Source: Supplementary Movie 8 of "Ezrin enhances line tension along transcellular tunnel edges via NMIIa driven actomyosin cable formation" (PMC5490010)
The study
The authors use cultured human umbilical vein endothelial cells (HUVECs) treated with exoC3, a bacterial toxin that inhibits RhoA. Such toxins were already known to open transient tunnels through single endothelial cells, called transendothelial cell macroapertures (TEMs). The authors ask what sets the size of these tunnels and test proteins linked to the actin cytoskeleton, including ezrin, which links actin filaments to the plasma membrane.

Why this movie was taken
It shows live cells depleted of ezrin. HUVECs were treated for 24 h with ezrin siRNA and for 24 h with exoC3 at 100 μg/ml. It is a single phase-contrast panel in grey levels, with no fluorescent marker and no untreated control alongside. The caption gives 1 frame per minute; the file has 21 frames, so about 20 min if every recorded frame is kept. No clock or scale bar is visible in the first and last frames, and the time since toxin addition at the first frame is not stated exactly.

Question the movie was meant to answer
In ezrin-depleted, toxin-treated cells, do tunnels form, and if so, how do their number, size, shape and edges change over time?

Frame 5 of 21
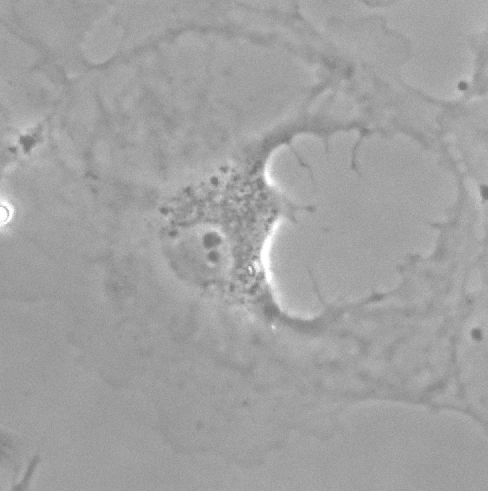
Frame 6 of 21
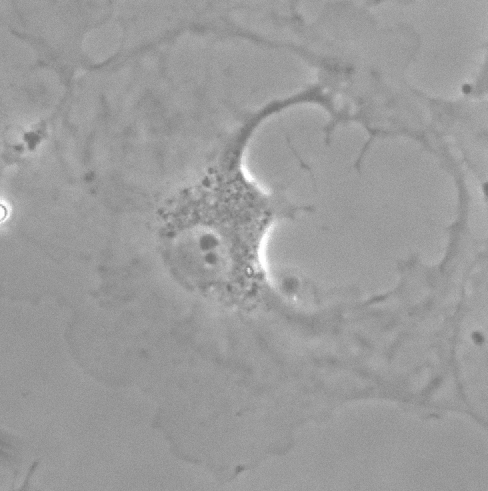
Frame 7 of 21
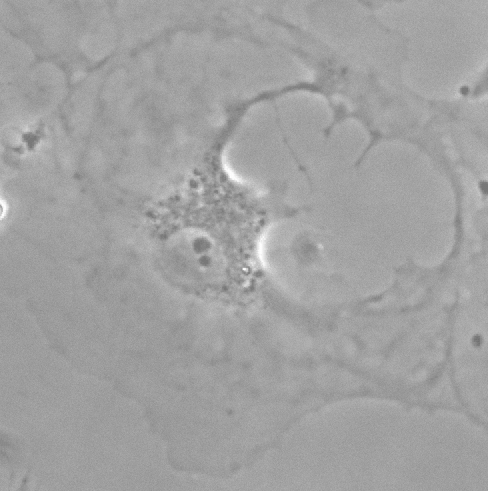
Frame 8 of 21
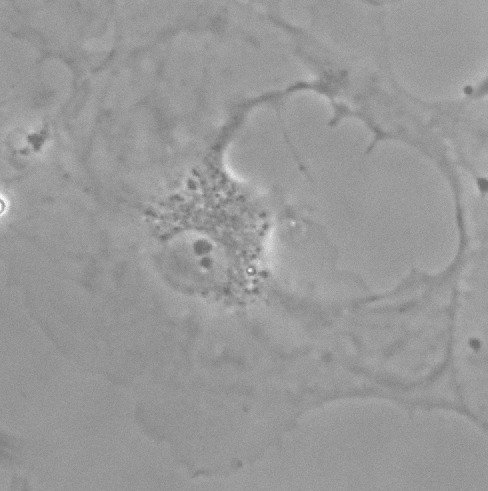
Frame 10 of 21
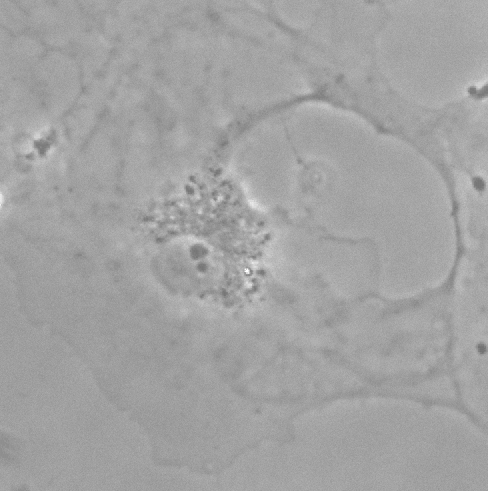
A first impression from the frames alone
Closing lamella starts beside a pinned cusp, which then marks its upper boundary. Frames: the cusp keeps a dense-tipped process in a fixed place (4-6). A grey veil appears there (7), and the lower lamella then spreads with its upper edge running out from the cusp as a nearly straight dark line (8-10), while the adjacent upper lobe stays open with a bright halo. Known: closure waves in such tunnels are described as actin-driven membrane extension. Inference: an adhesion left by the retreating rim may act as a start site or foothold for closure and as a barrier that separates two independently closing lobes. The notes treat the anchors only as brakes on opening, so a second role in closing would be new to this account.

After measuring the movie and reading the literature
Resealing sheets meet near a leftover anchor
In one resealing hole in a toxin-treated blood-vessel cell, the new sheet did not detectably start at a leftover attachment point, and although two sheets later met near that point, a direct test did not show that it held them back.

What speaks against the finding comes first. The test that an attachment point holds the sheet's edge came out negative, and the test across many anchors could not be run: there is one event and no adhesion marker.

After a toxin opens a tunnel through an endothelial cell, thin membrane sheets crawl back and close it. The first reader proposed that in this ezrin-depleted cell the first sheet starts at a cusp held by an attachment, and that the cusp then marks the sheet's upper border.

The cusp is real. Its tip is fixed in frames 4-7 while the perinuclear area moves. A sheet does cover the lower lobe, with an upper edge running from the cusp region in frames 8-13.

The start is not at the cusp as far as can be seen. One frame before the claimed onset an edge lies inside the lower rim (dip 5.8 grey levels, controls at most 1.5), while just below the cusp the dip is 0.8. That edge is weaker in frame 7 (2.7), so its history is not smooth. A floating body crosses the lobe and makes part of the grey patch described. By frame 8 the front spans the lobe, so the exact origin stays unresolved. Closeness to an anchor means little when 46% of the rim lies within 20 px of one (hand-placed).

In the other movies, 0 of 2 readable first closures start at an anchor (Movie 9; Movie 1). Two later events are ambiguous: the second tunnel of Movie 1, beside a debris cusp, and a small second wave above fibres in Movie 9. Movie 7 has many fibres and no wave, but myosin is depleted there.

The border first looked held: the darkest pixel at x=320 stayed at y=227-228 for six frames. But a fixed speck was already there before the sheet. With it masked, the edge moves as much at that column (sd 7.2 px) as at its neighbours (5.6-7.1 px). What remains is a notch where two sheets meet near the old tip in frames 14-18, which a jutting rim would give without any hold.

The source paper describes closure by membrane waves and Fig. 1d shows several on one rim. Figs 2, 4, 5 and 6 and Supplementary Fig. 7 add nothing on start sites. The nearest other paper opened links the WAVE complex to closing tunnel edges. This is ordinary wave closure; the anchor role is not supported.

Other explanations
1. The anchor starts closure (first reader). Against: no edge below the cusp in frame 6, 0 of 2 readable first closures elsewhere. Proximity is weak evidence: 46% of the rim lies within 20 px of one of 8 hand-placed anchors. For: the two ambiguous later events. Probability 0.1.

2. Anchor or remnant holds the lateral edge. For: notch near the tip in frames 14-18, ambiguous spike in Movie 9. Against: masked trace shows no minimum of movement at the speck. Probability 0.15.

3. Geometry only: a jutting cusp is where two independently closing lobes meet. For: the notch is clear only once the upper front arrives. Nothing measured excludes it. Probability 0.6; it is a version of the best explanation.

4. Floating body or halo makes the whole veil. It contaminates frames 6-9, but fronts persist to frame 18. Probability 0.03.

5. Drift or splice. The tip is fixed while the perinuclear area moves, and fronts are continuous. Probability 0.02.

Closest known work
PMC5490010 (source; passages and Figs 1, 2, 4, 5, 6 opened): nearest. Same tunnels, same local membrane-wave closure. Left as new: only that in one event two waves met near an old anchor.

PMC8185649 (passages opened): WAVE complex enriched at closing tunnel edges, more where lagging parts flatten. Same tunnels and wave closure; differs in that no adhesion remnant is discussed in the passages read.

PMC10959525 (passages opened): opening and closing cycles in exoC3-treated HUVECs; nothing found on start sites.

PMC4167701 (not opened, search result only): filopodial shaft adhesions and nearby lamellipodia; other cell and setting.

Maddugoda 2011 (MIM, Arp2/3 resealing): known only through citation, not opened.

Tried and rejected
Tests needed and outcome: (1) cusp first or lower rim first: run, against the cusp. (2) Edge steadier at the fixed speck once the speck is masked: run, negative; my earlier x=320 result is withdrawn as evidence of pinning. A first version of this trace had a sign error and followed the bright fringe, so it is not used. (3) Wave starts against many anchors with a random-rim null: cannot be run, too few events. (4) Adhesion or actin marker at the cusp: cannot be run.
Also rejected: patch mean intensity as an onset clock (halo and floating body); strip registration for drift (noisy); Movie 9 segmentation after frame 21 (fails in places, solidity 0.72 at frame 66). Movie 2 has no closure. Movie 6 is too coarse to place starts relative to cusps.

